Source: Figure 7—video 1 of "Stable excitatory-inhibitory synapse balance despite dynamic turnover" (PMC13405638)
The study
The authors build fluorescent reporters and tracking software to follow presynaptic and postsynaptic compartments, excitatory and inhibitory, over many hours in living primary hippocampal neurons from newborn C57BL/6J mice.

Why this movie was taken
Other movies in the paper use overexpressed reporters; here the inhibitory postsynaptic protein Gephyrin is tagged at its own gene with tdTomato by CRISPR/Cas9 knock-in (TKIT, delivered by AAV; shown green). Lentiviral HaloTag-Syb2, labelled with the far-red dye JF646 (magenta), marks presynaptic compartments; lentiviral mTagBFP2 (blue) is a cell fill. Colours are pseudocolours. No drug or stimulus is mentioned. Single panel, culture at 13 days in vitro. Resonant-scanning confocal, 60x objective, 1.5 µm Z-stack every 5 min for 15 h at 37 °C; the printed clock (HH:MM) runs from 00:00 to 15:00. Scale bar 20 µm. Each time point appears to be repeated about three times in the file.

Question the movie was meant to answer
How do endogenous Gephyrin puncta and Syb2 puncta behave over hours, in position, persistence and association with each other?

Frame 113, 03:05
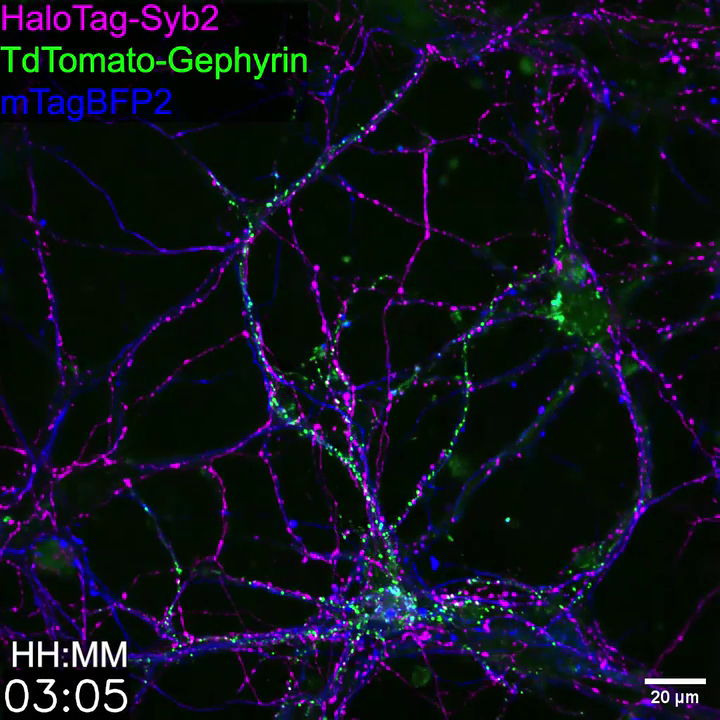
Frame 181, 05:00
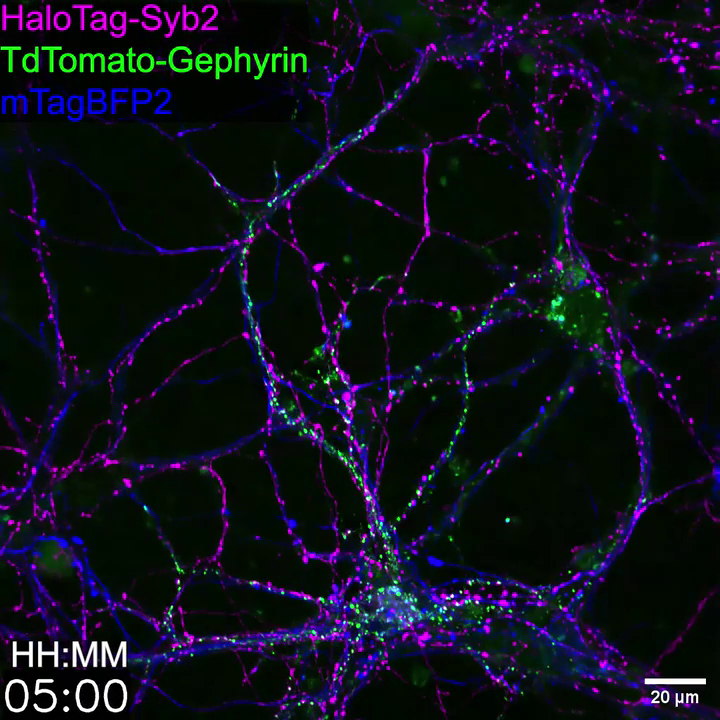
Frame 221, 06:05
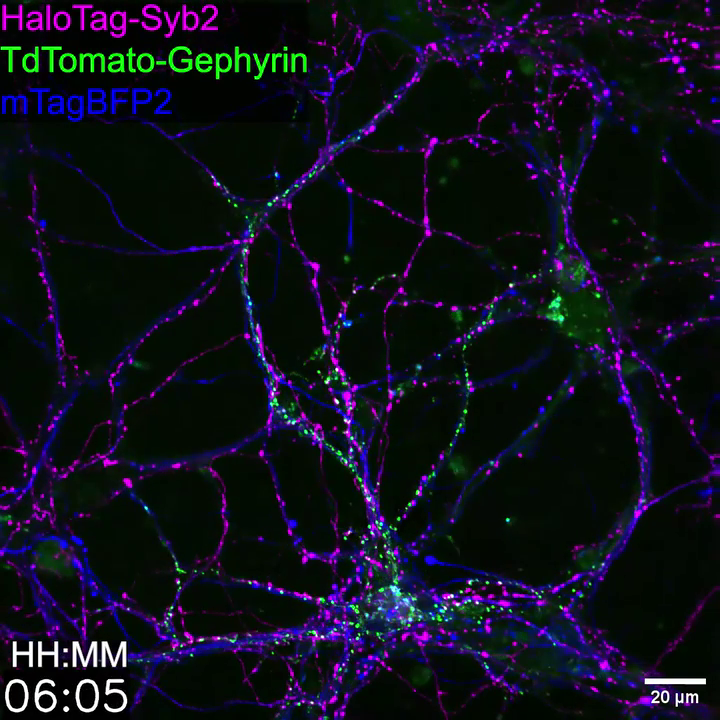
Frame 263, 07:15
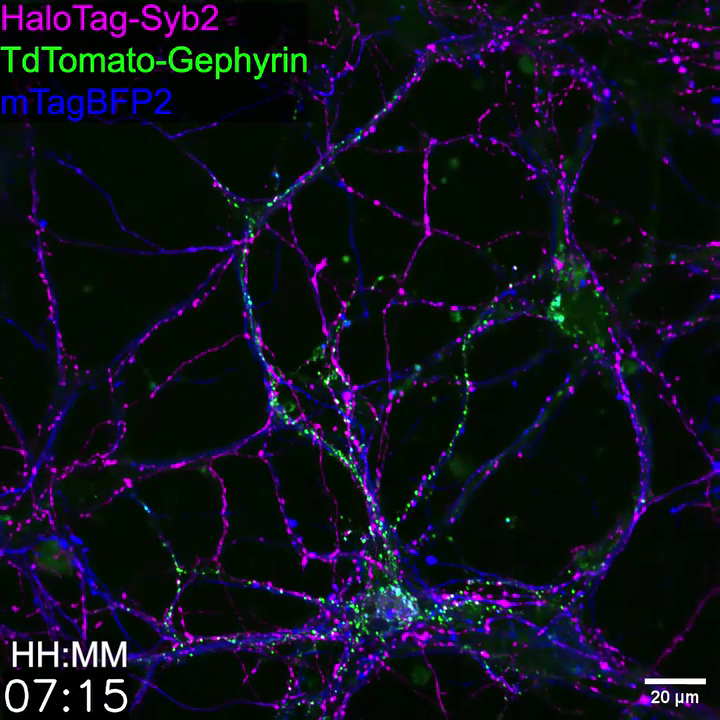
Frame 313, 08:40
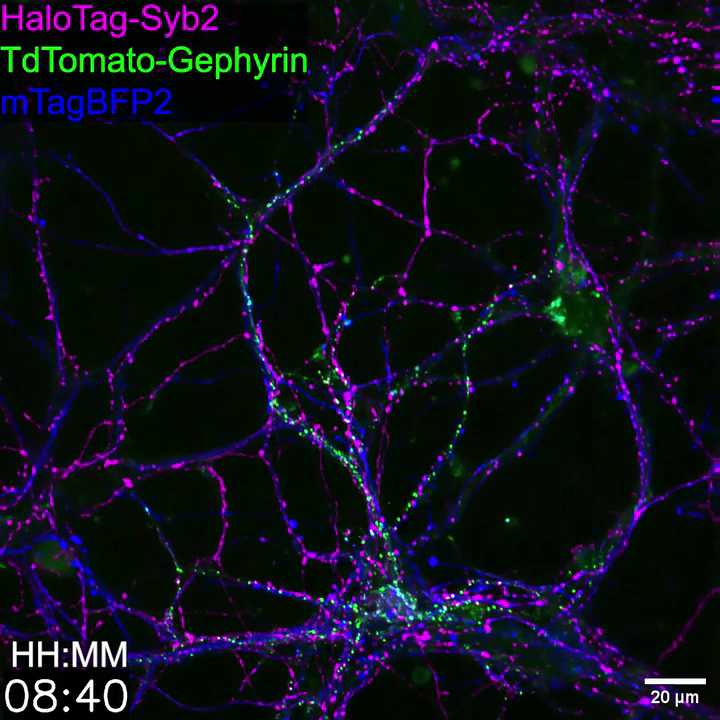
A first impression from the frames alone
The axon grows a lasting branch close to where its growth cone had forked more than nine hours earlier. The growth cone threw out a side arm at 02:20-02:25 and dropped it. Short protrusions recurred near the same place (07:15, 09:50-10:10, 11:20), a bright Syb2 spot sat there from about 09:20, and a stub became a branch about 25 µm long by 13:30. Collaterals are known to arise from axonal filopodia. My inference is that the fork left a lasting mark, such as looped or fragmented microtubules, an actin patch or a local adhesion, so that an abandoned choice was used hours later. Chance overlap on a roughly 25 µm shaft is a real alternative, because this is one event.

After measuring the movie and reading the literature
Axon branch emerges where its tip once forked
In one axon, the growing tip briefly forked and withdrew one arm, and about one micrometre from that spot short protrusions kept appearing over the next nine hours until one became a lasting branch.

This is one event, and the only other clear dropped fork found in the paper's movies did not behave the same way: 1 of 2 fits. The tests a causal claim needs (many axons; actin, microtubule or adhesion markers) cannot be run here.

What is seen is clear. A Syb2-rich axon crosses a gap between two fibres. At 02:20 its tip splits into a V; at 02:25 the left prong leads and the right lies sideways as an arm; by 02:30 the arm is gone. From about 11:45 the shaft sends out a process with a growth-cone-like tip that reaches about 27 µm and persists to 15:00. The field moves by at most 0.2 pixel. Arm base and branch base are about 1.3 µm apart on a 19 µm free shaft, same side.

The first reader's account of the interval needs correcting. The site did not wake after nine silent hours. Protrusions came at 02:50, 03:00, 03:35, 03:45, 04:30, 06:15, 07:05 and later. Signal beat background in 59% of time points before 07:00 and 82% after, against 0-5% in control windows; longest quiet spell 30 minutes. Much of it is dim: at a strict threshold the best row is on 22% and 47% of the time, with a longest gap of 60 minutes. So the site was recurrent; an unbroken structure is not shown.

The best reading (inference, about 0.45) is that the lost arm left a locally protrusive remnant and one attempt matured. That growth cones leave remnants which precede branches is established: a review says so, citing a 1998 study I could not open. The nearest paper I opened finds, in mouse hippocampal neurons, that split arms usually collapse and filopodial branches last. What remains new is both happening at nearly one spot on one axon.

Against it: chance overlap is about 0.08-0.16. A stationary green blob 5.5 µm away lies where the arm pointed, and a filopodium extended on that side before the fork, so a fixed cue could have drawn both. In fig1-video1 a dropped prong left nothing in sampled frames over nine hours. Another process in this movie protruded repeatedly without a fork being seen. The tip's longer stall left no site, but one stall against one fork proves nothing.

The source paper's text passages, Figure 7, its supplement and the checklist do not discuss branching. A well-resolved single example of a known kind; cause untested.

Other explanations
1. A fixed external cue drew both fork and branch (about 0.28). FOR: stationary green blob at (443,180), about 5.5 µm right of the shaft, present from 00:00; the 02:25 arm points to it and the branch passes below it; a filopodium at 02:05 near (436,193) preceded the fork; another recurrent process in this movie grows beside a stationary green blob at (346,258). AGAINST: the branch runs past the blob; 27 such isolated spots were detected, so proximity is weak evidence. Not excluded.
2. Coincidence of the fork with an independent shaft hotspot (about 0.15). FOR: one event, chance 0.08-0.16. AGAINST: site activity starts within 25 min of the fork.
3. Ordinary recurrent filopodia at a Syb2 spot, with the fork incidental (about 0.10). FOR: a second process in this movie protruded repeatedly from about 03:30 and lengthened late with no fork seen; a Syb2 spot sits at the site. AGAINST: the spot itself is first seen after the fork, so it does not separate cause from consequence. I withdraw my earlier comparison with the y=220 swelling, which lies outside the rows analysed.
4. Artefact such as drift, codec ghosting or blob bleed-through (under 0.02 for the bright protrusions; the dimmest signals could include some). Drift at most 0.2 px, no signal before axon arrival, shape changes between frames.

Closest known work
PMC8714070 (opened), the nearest paper opened: mouse hippocampal neurons; branches from growth-cone splitting collapse within hours (hazard ratio 5.0), filopodial branches persist over 24 h. Same: a split arm lost, a later side branch kept. Left as new: both at nearly one place on one axon; the passages read do not link the site of a lost split to a later branch.
PMC8440873 (review, opened): pause points contain growth-cone remnants that act as precursors of branching sites, citing Szebenyi 1998. Same mechanism class; here a brief fork rather than a pause.
PMC6793021 (Szebenyi et al. 1998): tried, not in the open collection; only its title, seen in a reference list, is known: interstitial branches develop from active regions demarcated by the primary growth cone during pausing. It may already contain such cases.
PMC3549987 (abstract only): zebrafish motor axons bifurcate at the growth cone first, collaterals later; no site reuse in the abstract.
PMC4063290 (Kalil and Dent): tried, not available.

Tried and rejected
Drift as the cause of coincidence: rejected, at most 0.2 px. Pre-existing process or blob bleed-through: rejected for the bright events, no side signal before arrival. A silent nine-hour gap: rejected at both thresholds (longest gap 30 min sensitive; 60 min strict). Pause as predictor: the tip's longer stall at y about 202-214 (roughly 00:35-01:30) left no protrusive site, but this is one stall against one fork, so my earlier suggestion that forking predicts better than pausing is withdrawn. Blue channel as independent confirmation: not used, because magenta display also writes to blue. Repeats: one clear dropped prong with no later activity (against), one ambiguous, none clear in fig5-video1.

